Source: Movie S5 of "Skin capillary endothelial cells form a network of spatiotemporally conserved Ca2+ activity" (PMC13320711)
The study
The authors use two-photon microscopy through the intact palmoplantar skin of living, anaesthetised adult mice to record Ca2+ in capillary endothelial cells, return to the same cells days to weeks later, and test the role of the gap junction protein Connexin 43 (Cx43).

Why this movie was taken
It is part of the long-term follow-up of mice whose endothelial cells lack Cx43 (Cx43cKO, tamoxifen-induced). Endothelial cells express the Ca2+ sensor GCaMP6s (green, brighter when Ca2+ rises) and the nuclear marker H2B-mCherry (magenta). Left: Day 0, one week after the first tamoxifen dose. Right: the same region on Day 14. Each recording is 300 frames, 3.44 s apart (17 min 12 s); a clock is at lower right. The movie ends with still average intensity projections of GCaMP6s for both days (fire colours, Lo to Hi), which are not time points. No control mouse is shown. Scale bar 20 µm.

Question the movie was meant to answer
In the same Cx43-deleted capillary cells, how does Ca2+ activity (which cells, how bright, for how long) compare between Day 0 and Day 14?

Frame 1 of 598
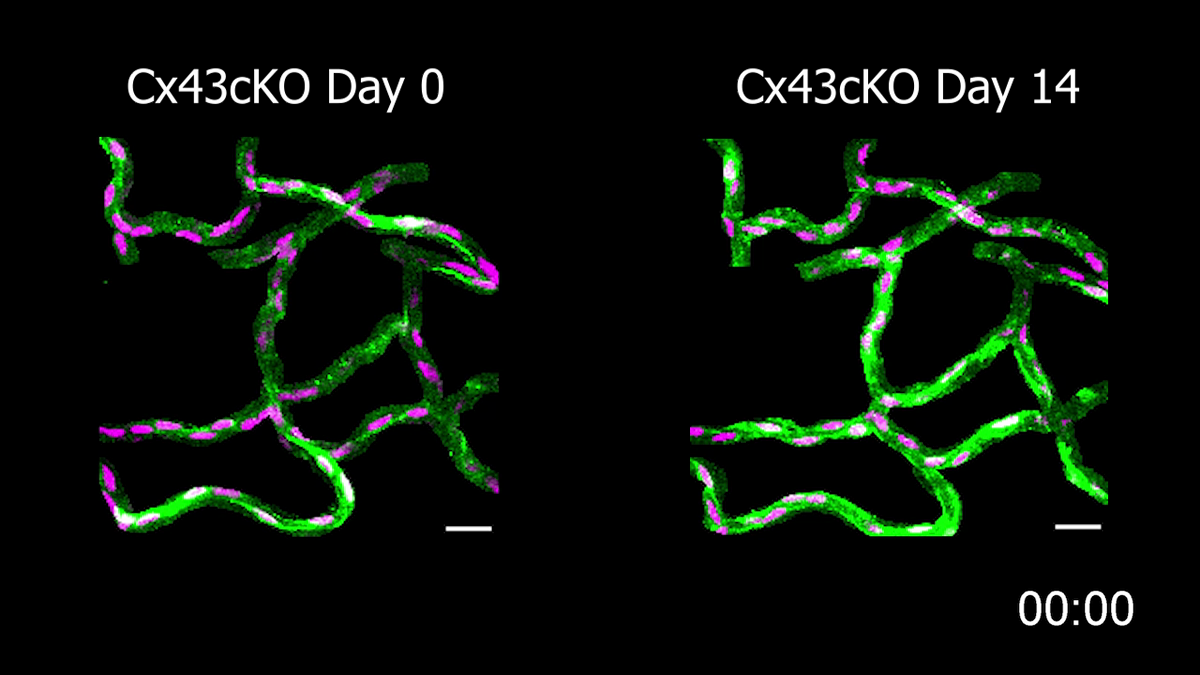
Endothelial cells form the walls of this skin capillary plexus as thin, elongated tiles joined end to end, their H2B-mCherry nuclei lying along each tube. In endothelium generally, cytosolic Ca2+ rises through release from the ER and entry across the plasma membrane, driven by flow and local agonists, and influences nitric oxide production, junctions and vessel tone. Gap junctions, including those built from Cx43, can pass Ca2+ and IP3 between neighbours, helping to spread a signal or dilute it. The experiment asks how individual cells handle Ca2+ as time without Cx43 lengthens; since connexins usually turn over within hours, much of the protein may already be gone by Day 0.

On Day 0, activity is patchy: GCaMP6s is high in a few cells, mainly along the lower loop and an upper capillary, while cells in most other segments sit near baseline, some directly next to bright ones. By Day 14 the same branching network persists, but elevated GCaMP6s extends through the central vertical and oblique segments and the lower branches, while the upper capillary that was bright is now dimmer. More cells therefore seem to hold raised Ca2+, though one instant cannot separate sustained elevation from brief transients, and sensor level or imaging depth could contribute.

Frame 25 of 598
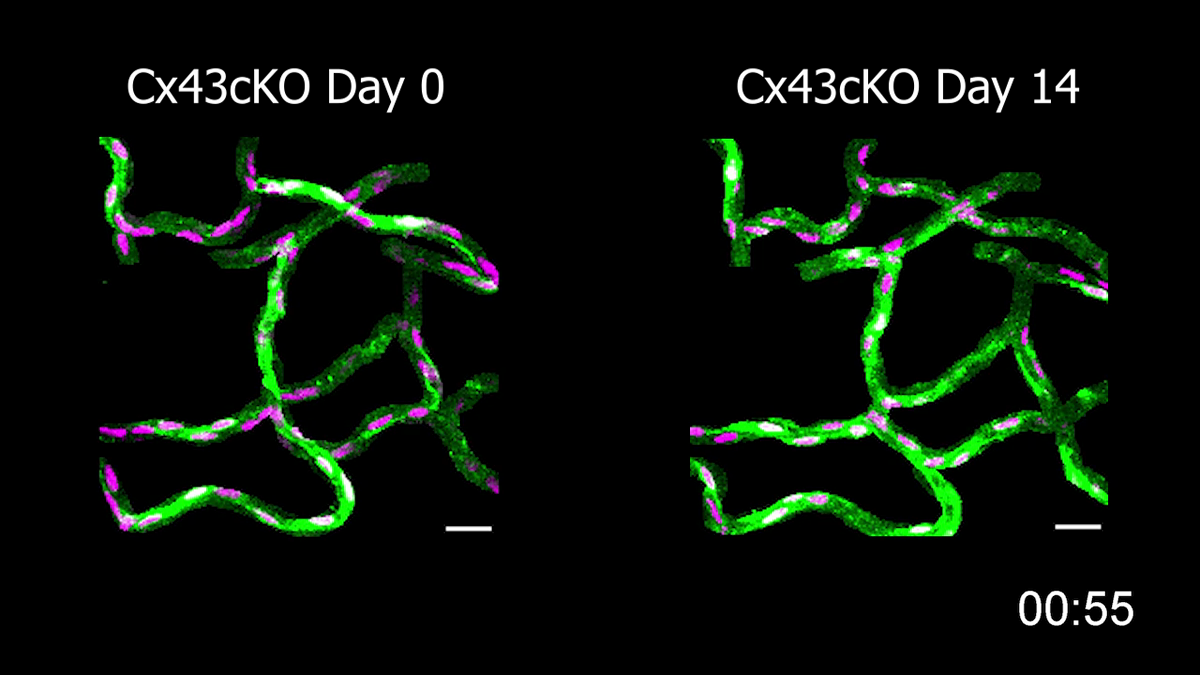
On Day 0, individual endothelial cells switch into raised Ca2+ at different moments, rather than the network firing together. By 17 s GCaMP6s has risen in the lower part of the central vertical capillary, in the cell at its top branch point and in the left part of the upper capillary. The upper stretch of the central capillary follows only by 55 s, when a cell on the right-hand vertical segment also lights up beside a dim neighbour. The lower central stretch stays bright for over 30 s, far longer than GCaMP6s takes to decay, so Ca2+ is probably being sustained by entry across the plasma membrane after store release. The late rise above it could be slow spread through other connexins or ATP, or independent activation.

On Day 14, the central and left branches remain elevated, suggesting persistent Ca2+, while the lower-right branch dims and the upper-left capillary brightens. Long-lasting signals thus occur on both days, and the Day 0 contrast in the first frame partly reflected timing.

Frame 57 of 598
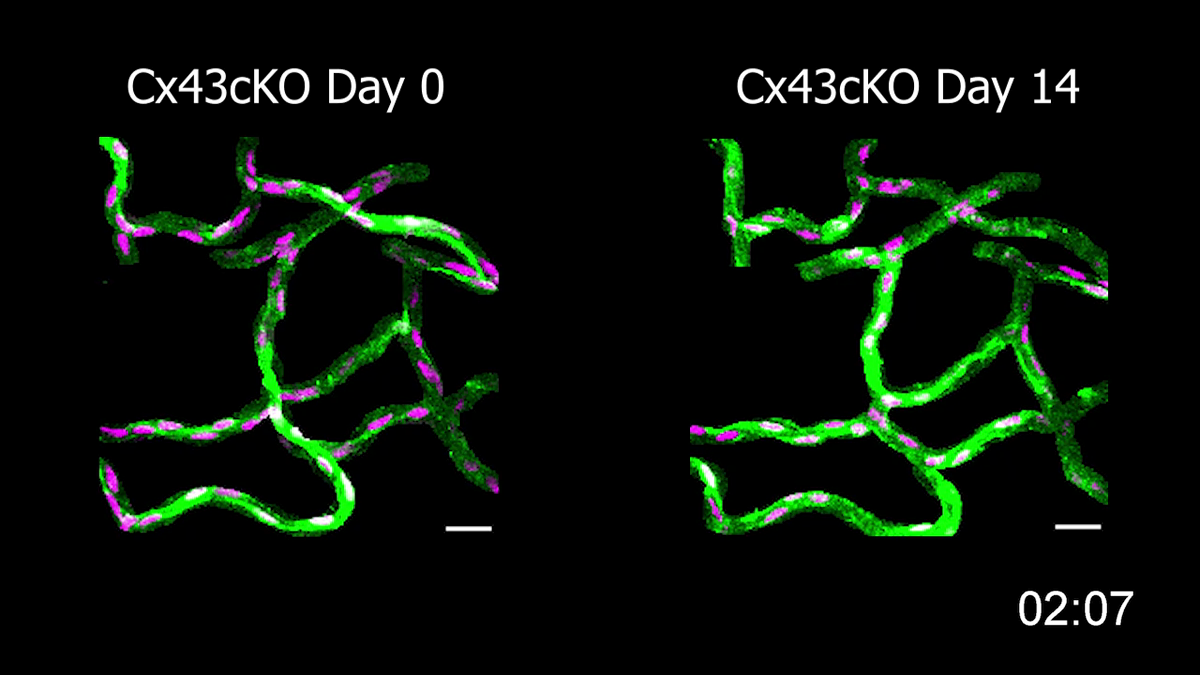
Two kinds of Ca2+ signal now separate: some endothelial cells hold Ca2+ high for the whole interval, while others fire and clear it. On Day 0, cells of the lower loop and the right part of the upper capillary stay bright for over a minute. The right-hand vertical cell, by contrast, is dim again by about 01:19, and the upper central stretch fades by 02:07 while the stretch below stays high, so these neighbours end their signals independently.

On Day 14, the central and lower-left cells remain elevated, and brief events occur around them: at the upper capillary crossing at 01:19, in the right-hand vertical segment at 01:29, and in an upper-left cell by 02:07. The first two largely subside within about 15 s, fitting store release followed by pump clearance, whereas the plateaus probably need continuing Ca2+ entry. The oblique branch, which joins the right-hand vertical segment, does not take part in its event: it brightens in a single image only, when the nuclear H2B-mCherry brightens too, so tissue movement explains that flicker better than Ca2+. Beyond the lower-right junction, cells that had been high clear by about 01:50. No wave crosses the network.

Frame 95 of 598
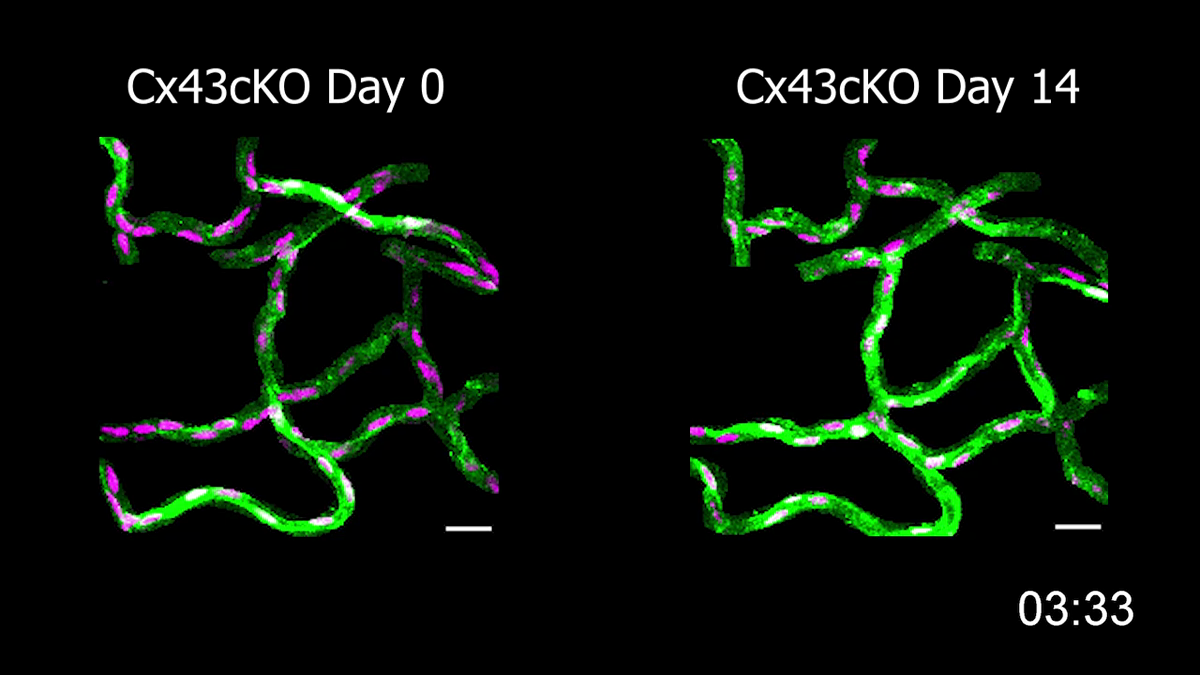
Some endothelial cells now fire repeatedly while others hold their plateaus, so the two behaviours look like differing cell states rather than stages of one event. On Day 14, GCaMP6s rises again at the upper capillary crossing at 02:52 and falls by 03:05. By 03:33 the lower right-hand vertical stretch relights, about two minutes after its earlier event. Such repeats would fit IP3-driven release with store refilling between events, though the same cell may not be responsible each time. One edge of this tube was already brighter at rest, and the new rise spreads across most of the width, so cells sharing the wall differ in resting signal but probably join this event together. Central and left-branch cells stay elevated beyond three minutes, probably through continued Ca2+ entry.

On Day 0, the lower loop also holds its plateau, so persistence is not unique to Day 14, just more widespread there. Meanwhile the left part of the upper capillary brightens as its far right end dims, and the central stretch above the lower junction fades by 03:33, ending a signal of roughly three minutes.

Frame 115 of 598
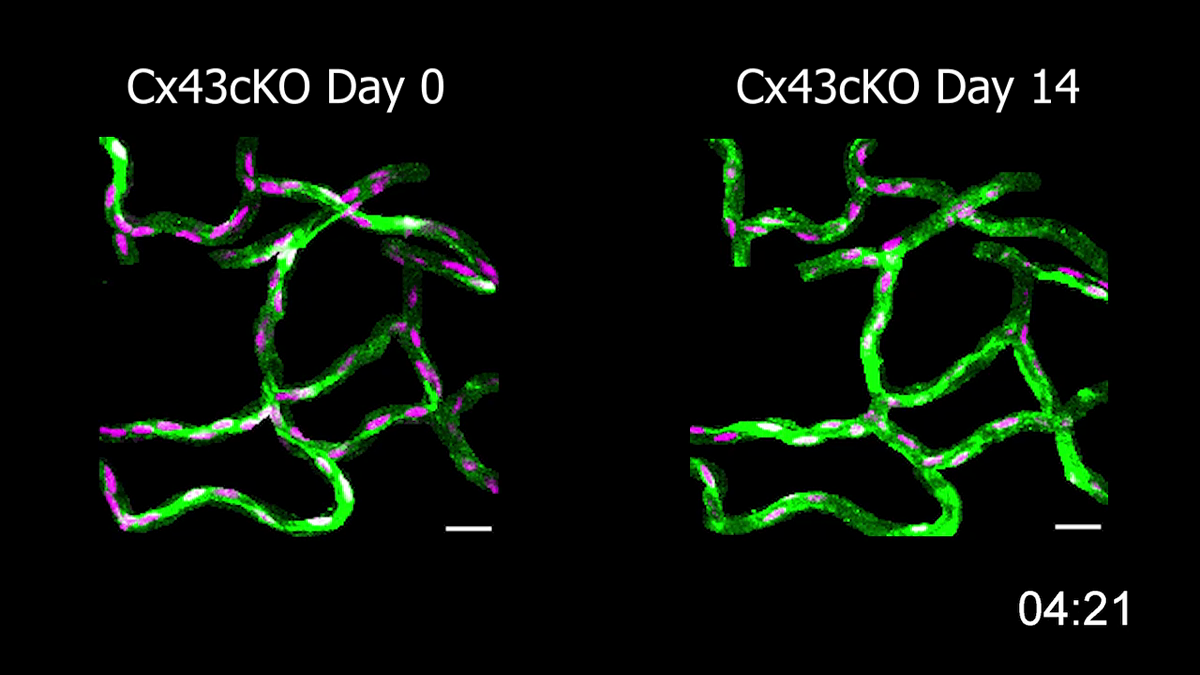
Ca2+ activity is now moving between cells on both days, and some cells end long signals as others begin. On Day 0, GCaMP6s rises in the upper-left capillary and at the top of the central capillary by 03:57. By 04:21, cells in the left branch and at the base of the oblique branch, which meet at the lower junction, are bright too. This clustering could reflect a shared local trigger such as flow or ATP, or coupling through remaining connexins, but I see no clear travelling front. The left part of the upper capillary clears, while the lower loop keeps its plateau.

On Day 14, the right-hand vertical segment behaves as at least two cells: its upper stretch clears by 03:40, but the lower one stays high for roughly another 35 s, then weakens as the branch beyond the junction lights up at 04:21. Part of the lower loop also dims, so its raised Ca2+ was not permanent. The central plateau persists past four minutes, which still suggests continuing Ca2+ entry.

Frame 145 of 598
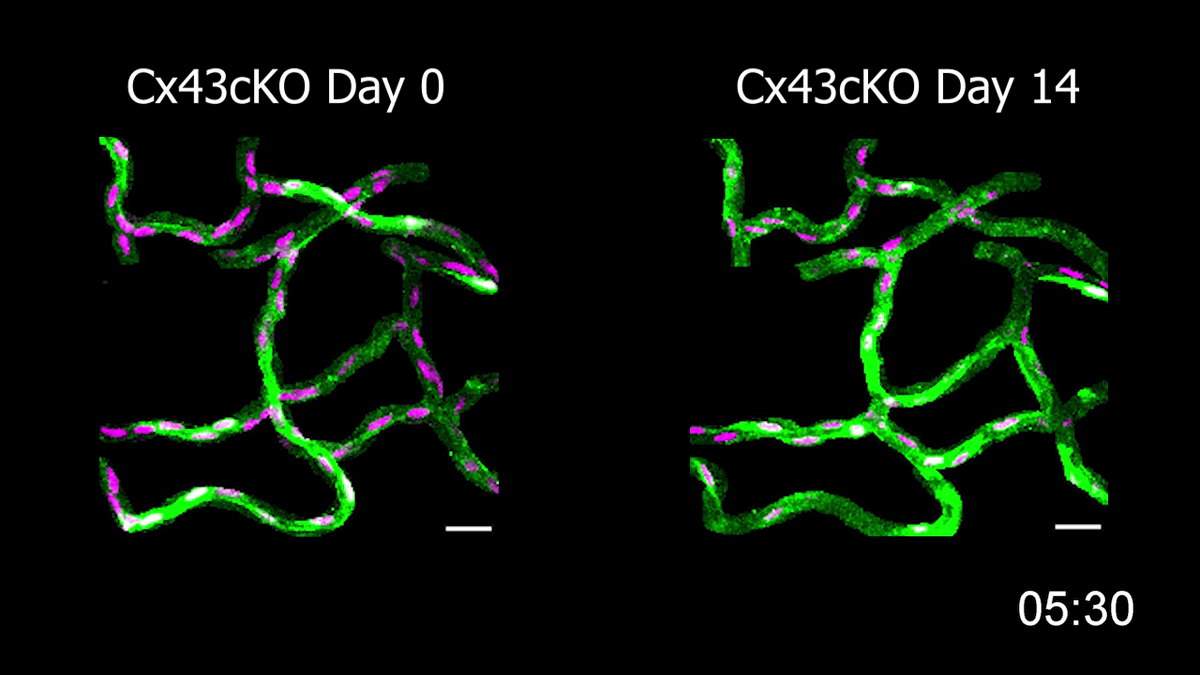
Capillary cells on Day 14 again combine brief, repeated firing with long plateaus, and the repeats are irregular. The upper stretch of the right-hand vertical segment fires at 04:31 and is dark by 04:55, about a minute after its flash at 03:33; it had also fired around 02:00 and 02:20, so its gaps range from about 25 s to over a minute. The lower stretch joins about 10 s after the upper one, at 04:42, which would fit local spread between these neighbours or separate responses to a shared stimulus. The oblique branch at the same junction stays level, so whatever recruits the vertical cells does not reach it. Part of the lower-right branch is bright by 04:42, and an upper-capillary cell lights up by 05:16. The central plateau now exceeds five minutes, while the left branch weakens, so its raised Ca2+ was not fixed.

On Day 0, Ca2+ falls at the top of the central capillary and the base of the oblique branch, while the left part of the upper capillary fires again and the lower central stretch brightens by 05:30. The lower loop stays high, probably still supported by Ca2+ entry.

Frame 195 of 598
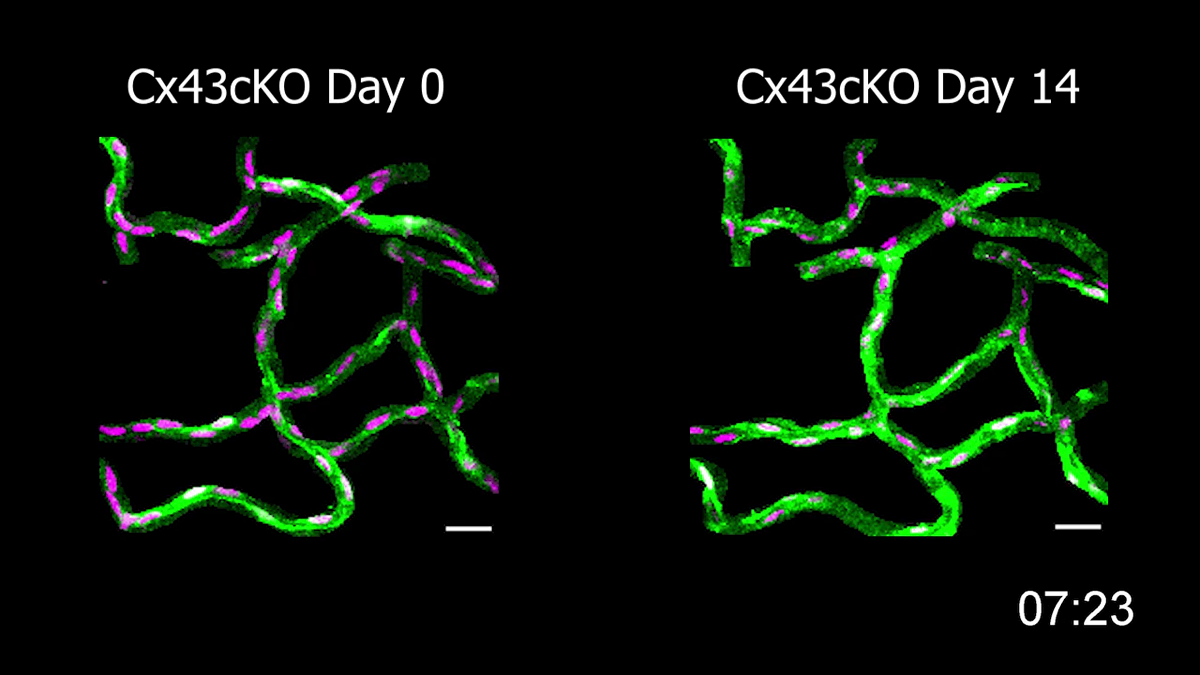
Sustained Ca2+ signals are ending in connected Day 0 cells, while the Day 14 centre still holds its plateau. On Day 0, the lower central stretch stays high until 06:45 and has largely cleared by 07:06. The cells between the lower junction and the loop weaken too, and by 07:23 GCaMP6s in the loop's right bend has dropped after more than seven minutes, although parts stay bright. So even this plateau is not fixed. Reduced Ca2+ entry, with pumps clearing the cytosol, would explain it; the staggered decline could reflect loss of a shared stimulus, residual coupling or separate endings. Meanwhile, the signal in the upper capillary extends rightward around 06:30–07:00, then retracts, as if a neighbouring cell fired briefly beside a sustained one.

On Day 14, activity steps along the upper capillary: its left cell is still bright at 05:41 when the next stretch lights up at about 05:44, and the crossing is bright by 06:05, after which all three dim. Handover through ATP or remaining connexins is possible. The central cells exceed seven minutes of raised Ca2+. The upper-left capillary fades, relights at 07:06 and weakens again, and by 07:23 cells light up at the upper crossing and the loop's left end.

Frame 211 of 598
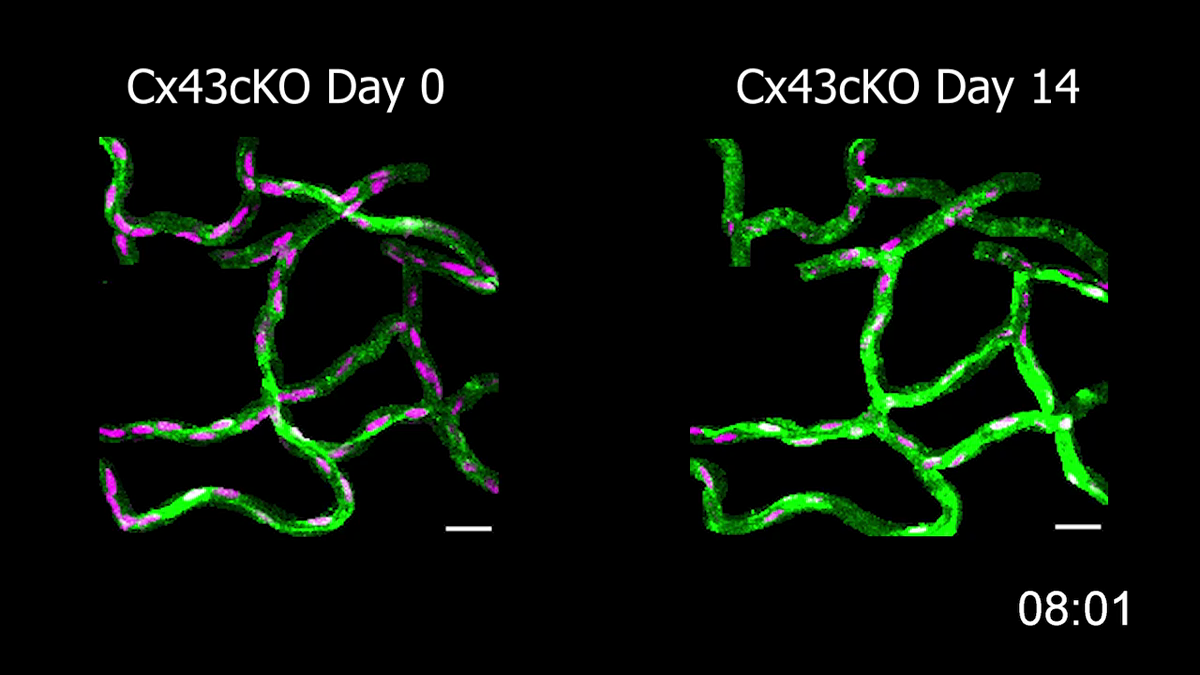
On Day 14, Ca2+ activity spreads outward from the right-hand vertical capillary, the clearest spatial sequence so far. After a faint flash at 07:38, the upper stretch, along one edge, and the lower stretch rise nearly together at 07:44–07:47. About 10–15 s later, by 08:01, the signal appears at both ends: in the bend at the top with the limb leaving it, and at the lower-right junction. This outward order would fit local recruitment of neighbours through ATP or remaining connexins, although staggered responses to flow could look the same. The middle of the oblique branch, which shares the junction between the two stretches, shows no matching rise, so recruitment is selective.

Elsewhere on Day 14, the left-loop cell has dimmed by 07:34 and the crossing vessel by 07:44, consistent with brief release and pump clearance, while the central cells weaken slightly but stay elevated beyond eight minutes. On Day 0, cells just above the lower junction fire again from about 07:48 and those below it by 08:01, so their earlier decline was reversible. Where the oblique branch meets the right-hand vertical capillary, brief events come at about 07:30 and 07:45. The upper capillary stays active.

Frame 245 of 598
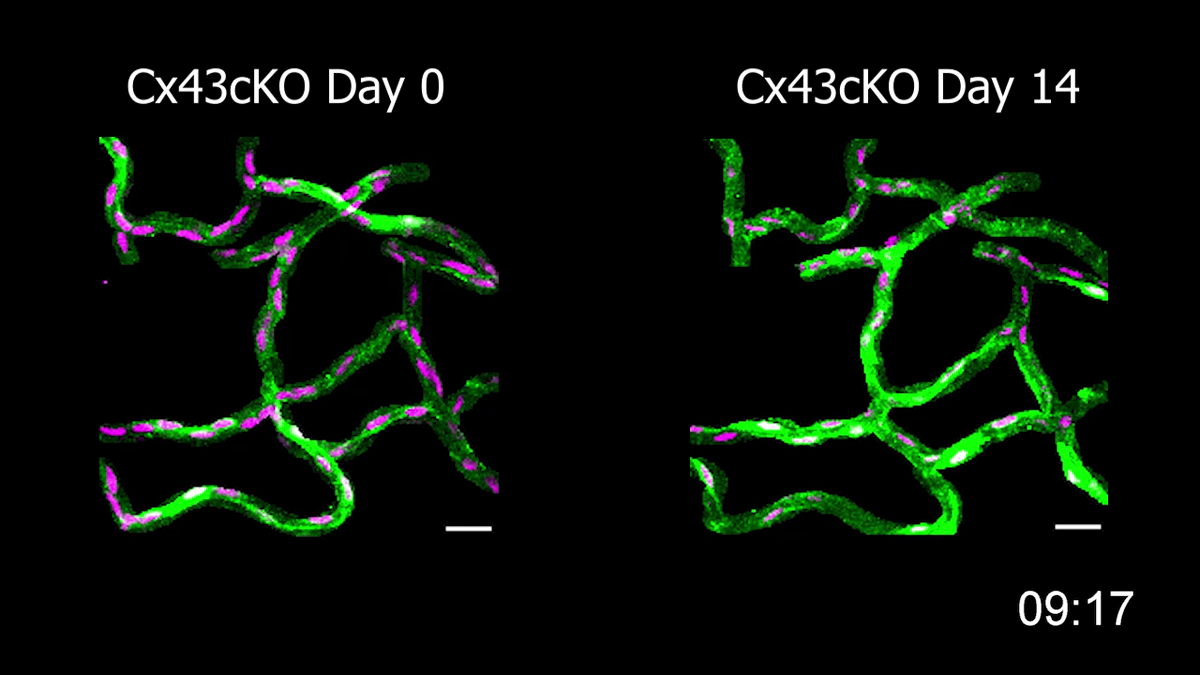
The cells recruited along the Day 14 right-hand vertical capillary now clear their Ca2+ separately, after a last step of spread. As the upper stretch dims by 08:12, the signal moves about 15 µm outward along the limb beyond the bend between 08:01 and 08:08, and that limb is dark by 08:15. The lower stretch holds until about 08:35 and weakens over the next ten seconds or so, while the cell beyond the lower-right junction stays largely high through 09:17. A shared trigger or coupling may have started them together, but each cell's own balance of release, entry and pump clearance probably sets how long its signal lasts.

Brief events continue around the Day 14 plateaus: a cell between the upper crossing and central branch point fires at 08:39 and has cleared by 08:53. By 09:17 cells at that branch point and in the lower-right branch near the loop light up, too far apart to suggest simple spread. Central and left-branch cells remain elevated beyond nine minutes, probably through continued Ca2+ entry.

On Day 0, the left upper capillary strengthens from about 08:20, a cell in the branch between the lower junctions fires for half a minute (08:26–08:57), and an upper-left cell is active by 09:17. The loop's left half stays high while its right bend remains lower, so persistent signalling continues there in fewer cells.

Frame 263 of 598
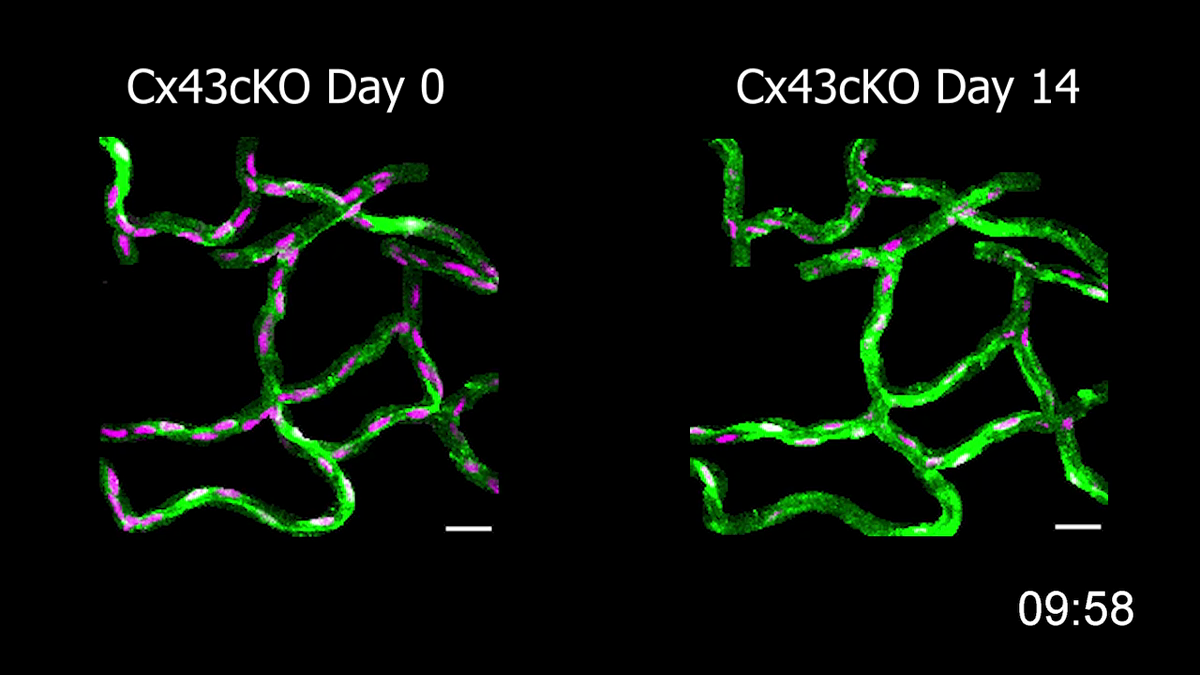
The upper stretch of the Day 14 right-hand vertical capillary fires again, and its irregular repeats argue against a fixed pacemaker. GCaMP6s rises there at 09:34, about a minute and a half after its last strong event ended; the bend above rises with it, and by 09:58 the signal has weakened without clearing. Just before, the cell beyond the lower-right junction peaks at 09:31 and reaches the junction itself, then fades by about 09:45. The lower vertical stretch between these two sites stays level, so no signal is seen travelling up the vessel, and separate store-release events are the simpler reading.

The Day 14 cell at the central branch point has dimmed by 09:24, while one just right of the upper crossing lights up at 09:48. Central and left-branch cells stay high, so these brief events are not ending the plateaus.

On Day 0, the upper-left cell stays strongly active while the left upper capillary weakens. By 09:58 the lower right-hand vertical segment brightens along one edge, suggesting that cells sharing a wall differ in Ca2+.

